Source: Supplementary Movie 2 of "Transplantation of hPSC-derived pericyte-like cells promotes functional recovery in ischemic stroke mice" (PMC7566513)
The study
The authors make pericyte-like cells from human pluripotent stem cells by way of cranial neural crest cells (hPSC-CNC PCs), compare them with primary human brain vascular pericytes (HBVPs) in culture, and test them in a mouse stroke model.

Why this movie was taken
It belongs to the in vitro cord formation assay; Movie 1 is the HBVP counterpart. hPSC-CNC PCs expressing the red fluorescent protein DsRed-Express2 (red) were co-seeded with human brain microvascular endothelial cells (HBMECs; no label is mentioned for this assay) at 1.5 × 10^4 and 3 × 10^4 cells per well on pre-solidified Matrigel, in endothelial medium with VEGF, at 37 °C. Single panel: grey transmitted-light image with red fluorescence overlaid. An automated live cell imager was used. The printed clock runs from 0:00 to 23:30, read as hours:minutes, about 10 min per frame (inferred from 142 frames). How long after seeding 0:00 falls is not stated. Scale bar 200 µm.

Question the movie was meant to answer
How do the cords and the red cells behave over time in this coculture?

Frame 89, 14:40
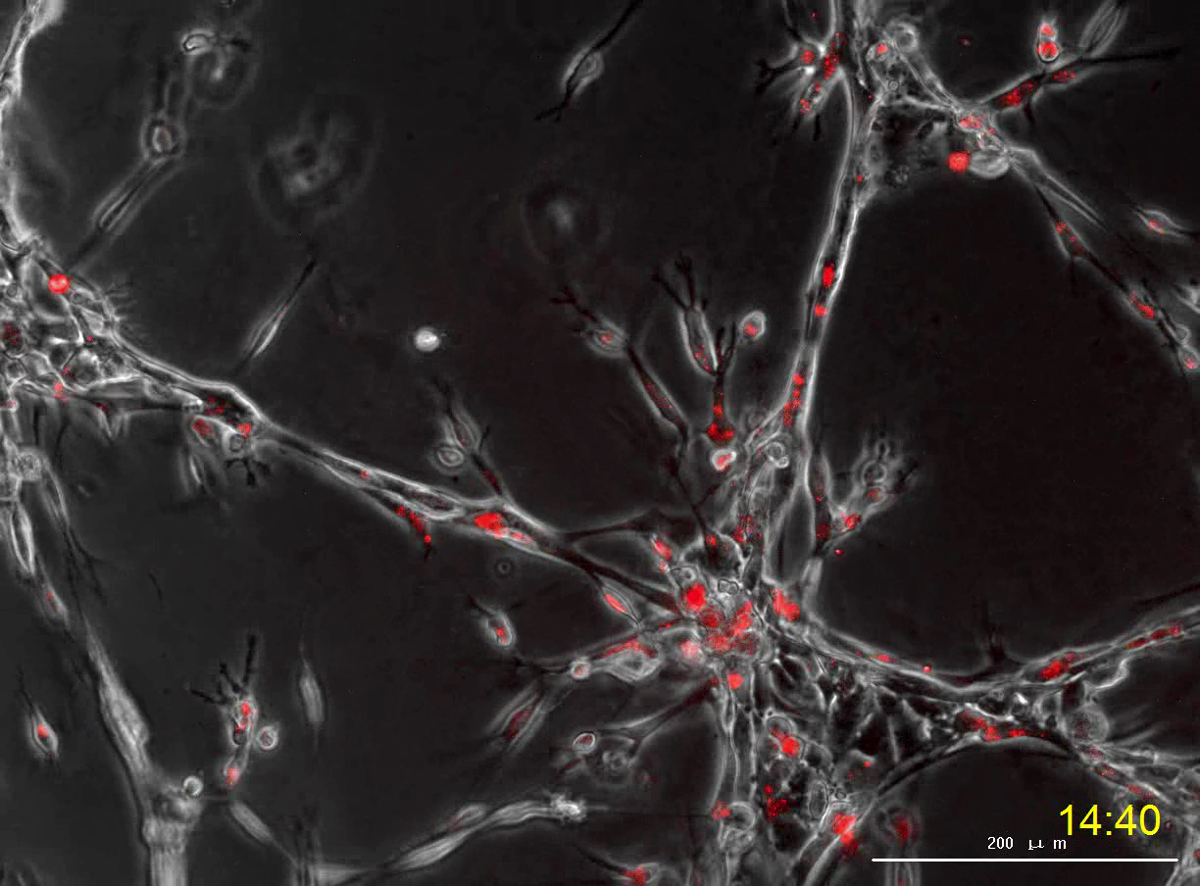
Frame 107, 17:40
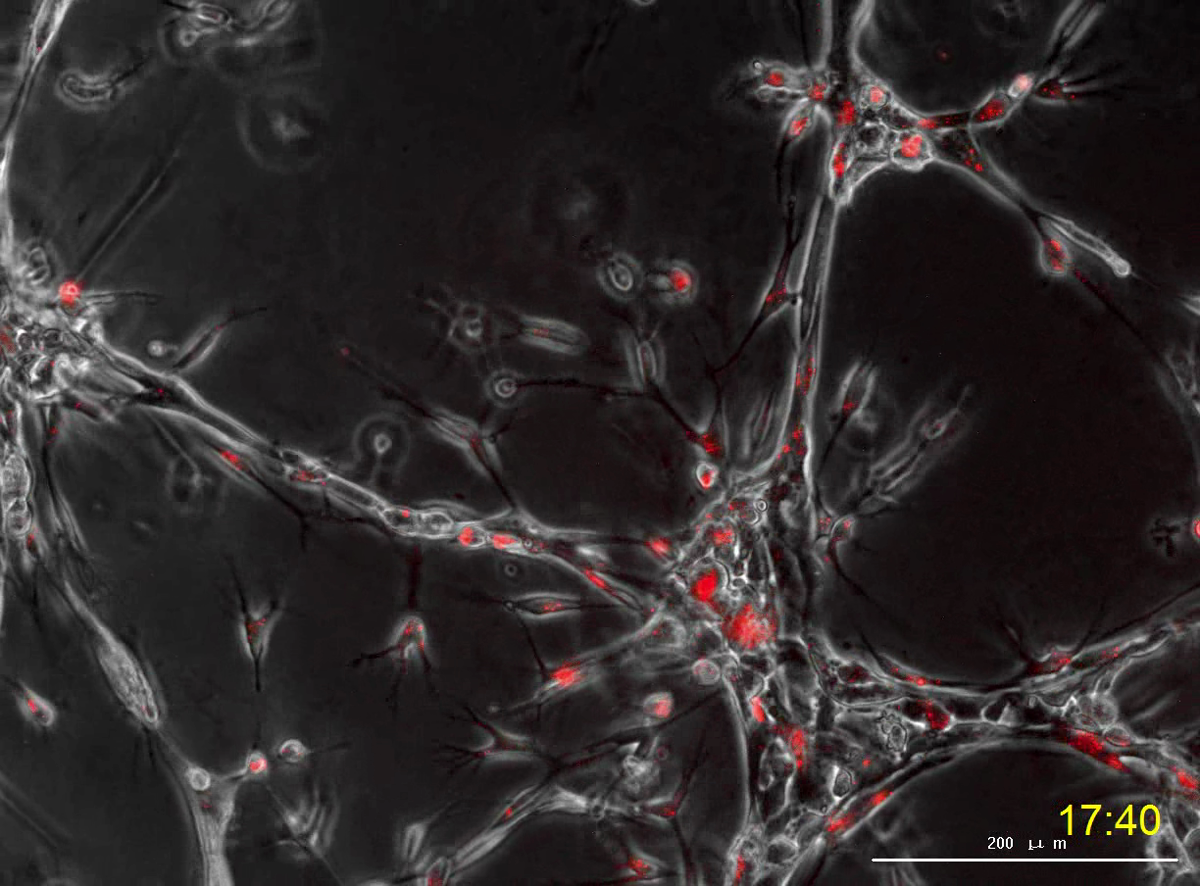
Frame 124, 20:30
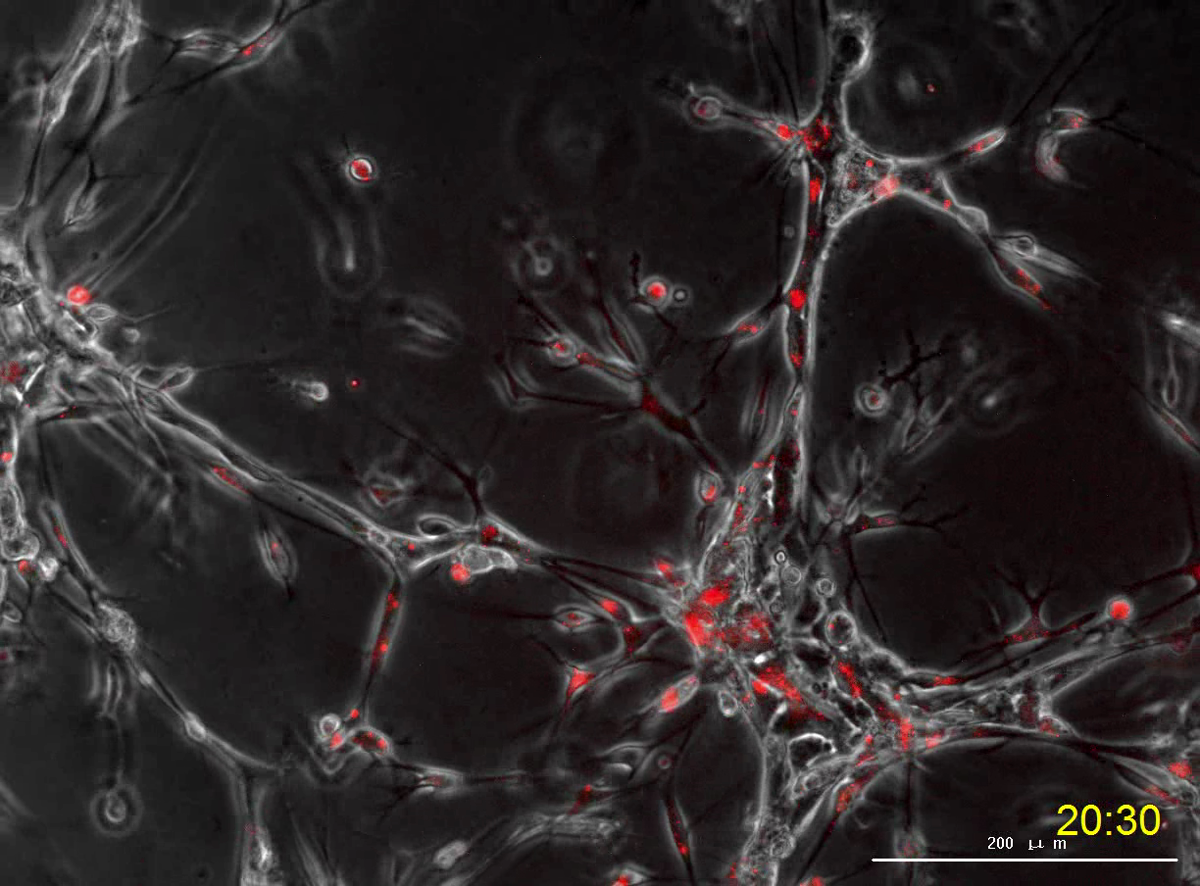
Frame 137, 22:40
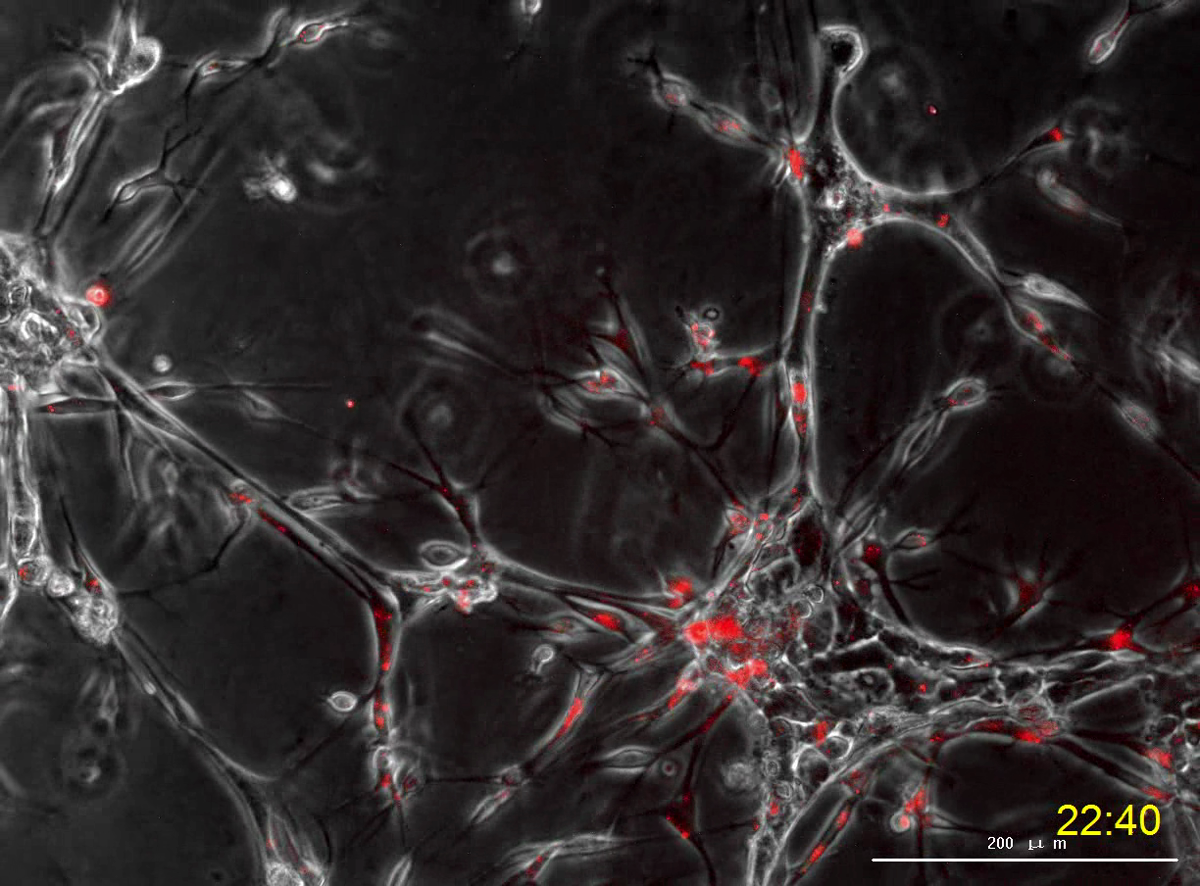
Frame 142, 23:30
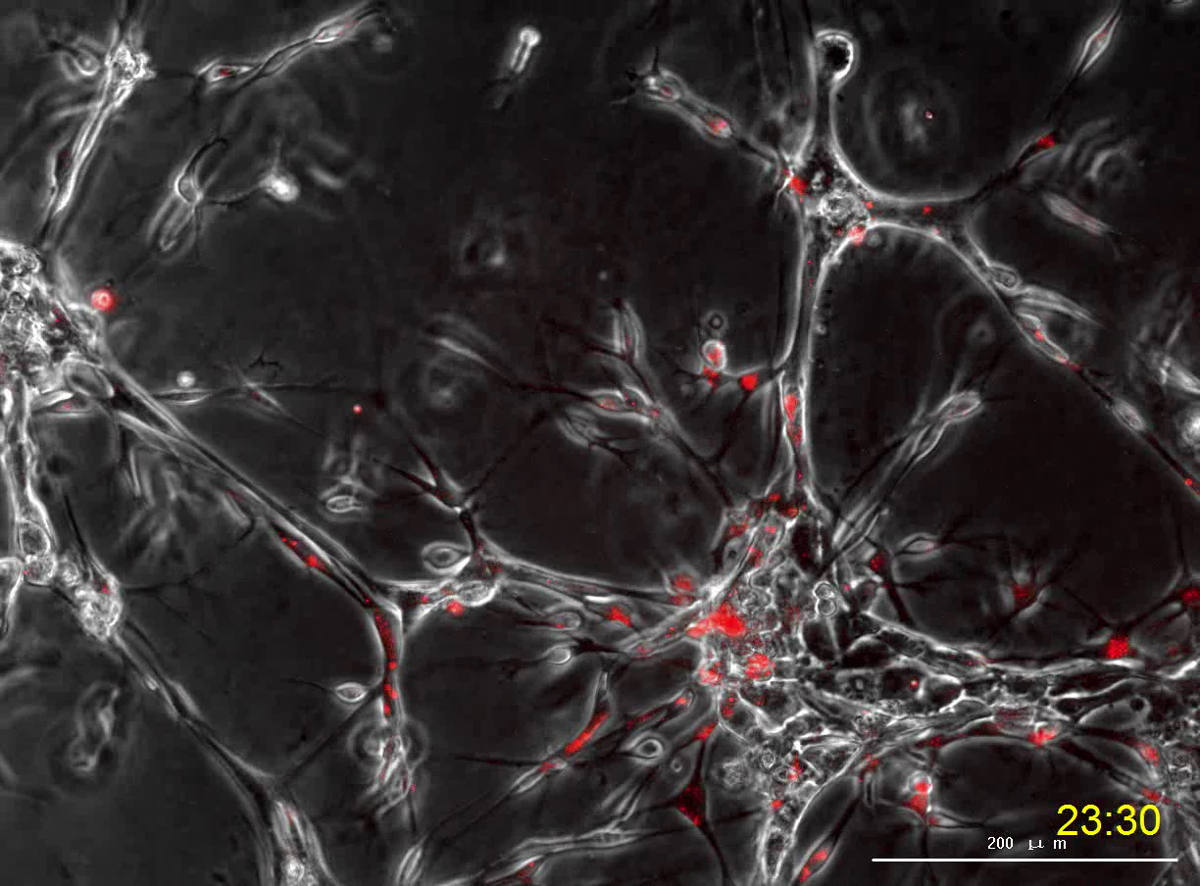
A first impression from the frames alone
A DsRed pericyte-like cell leaves the cord first, and a second DsRed-bearing process follows the same path to complete a new load-bearing bridge. Seen: around 15:40-16:10 a DsRed cell leaves the cord and branches ahead, trailing a thread that parts between 18:10 and 18:50. A second DsRed-bearing process comes down the same path from 18:40. By about 19:30 a continuous strand links the cord to cells below, and the cord is drawn into a fork at its base. The link is still present at 23:30. Known: in this kind of assay pericytes are usually described as following or covering endothelial cords. Inference: pericyte-like cells may pioneer a branch, perhaps by leaving a matrix track, a loosened gel channel or an invisible thread that guides the follower. One event cannot exclude unlabelled endothelial cells leading or sharing the bridge.

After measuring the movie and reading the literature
Red pericyte-like cells build a new cord bridge
In one time-lapse event a red pericyte-like cell crawls out of a cell cord while a second process, probably from another red cell, grows out close behind it, and the two form a lasting bridge; a similar single file of red cells is seen elsewhere in the same movie, but makes no bridge.

The event is real, but it is one bridge, and the first reader split what looks like one continuous process into two. The deciding test, a membrane and endothelial label, cannot be run on this movie.

A DsRed cell begins to protrude from the cord at about frame 84 and is free by frame 98. It moves down at about 27 um/h. Behind it a dark process several um wide, rooted in the cord, lengthens from about 10 to 42 um by frame 107, pauses while the leader pulls ahead, and then advances to meet it. It does not recoil. At frame 113 red material fills it as a red body in the cord nears its root. So the second process was in place about two hours before '18:40'.

Whether it was already DsRed is less sure. Its red excess is above the control median in 12 of 12 frames, but 7-18 of 92-118 other dark objects per frame are as red or redder. The controls include DsRed cells, so this is support and not proof. A leader's tail or an unlabelled endothelial process remains possible.

The file arrangement is not unique. In a hand look at five outgrowths in this movie, two show a clear red-behind-red file; the second one branches but makes no bridge. In the HBVP movie one red-led file has an unlabelled-looking follower and makes no bridge. Many outgoing cells in both movies show little red, so no excess of red leaders is claimed.

The bridge is also met from below by processes of other cells at frames 110-114. The cord bends from 176 to 139 degrees, but it was already at 166 at frame 112, before closure, and neighbouring cord sags too. 'Load-bearing', and any matrix track or guidance cue, are untested.

The source paper reports cord length, retention and network appearance only; Fig. 4 is an in vivo plug assay. The nearest paper opened, PMC6173884, shows leading pericytes in fixed human fetal brain and cites work since 1992 on pericytes ahead of sprouts and pioneering pericyte strands. What is left as new is one live example of close following that ends in a lasting bridge. The next step is two-colour membrane imaging at 2-3 min with blinded counts of leaders and followers over many bridges.

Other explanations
(1) Leader's own tail, left behind and then entered by another cell (about 20%). For: the end follows the leader's rear at f98-107. Against: no recoil through the gap, usually wider at the cord end to f109, later advance.
(2) Unlabelled endothelial process that DsRed cells then use (about 15%, not excluded). For: HBVP file with unlabelled-looking follower; many outgoing cells with little red; red test not decisive. Against: red excess above control median in 12 of 12 frames.
(3) Matrix track, gel channel or invisible thread: untested; can add to any of the above, needed at most for the short gap.
(4) One cell dividing into leader and follower: the leader rounds at f98-101; no clear mitosis at 10 min sampling.
(5) Drift, splice, repeated frames: rejected.

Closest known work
Nearest opened: PMC6173884 (keyword passages), fixed human fetal cortex and glioblastoma. 'Leading pericytes' escort growing microvessels and send processes to facing vessels; its Discussion cites pericytes in front of sprout tips and bridging opposing sprouts (Nehls 1992) and 'guiding (pioneering) pericytes' forming strands (Virgintino 2007, 2008). Those older papers were not opened. Same: pericytes first, and bridging. Left as new: one live sequence in which a red leader is followed closely by a second process that becomes a lasting strand, with stem-cell-derived cells.
PMC6770602 (keyword passages): live aortic ring, pericytes move independently of endothelial cells in bursts, along endothelial sprouts; differs in order.
PMC9795717 (keyword passages): MSC-endothelial contacts in a chip; no pericyte-led bridge in passages seen.
PMC12321763 (abstract opening only): review of bridging pericytes whose processes detach to link capillaries.

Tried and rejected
Fixed-window kymograph mixed cord motion with the process; replaced by a check. First shaft tracer failed in several frames; its deviation values are unused. Per-frame tips in a check are unreliable at f109-114 (jump between y 618 and 634), so kymograph and pictures were used. First red control had only 3 processes; widened to 92-118 objects per frame, which weakened the claim. Automatic cord edges were noisy and showed the neighbouring cord moving too. Reliable excess of DsRed leaders: not testable, since DsRed is granular and many cells are out of focus; many outgoing cells show little red.

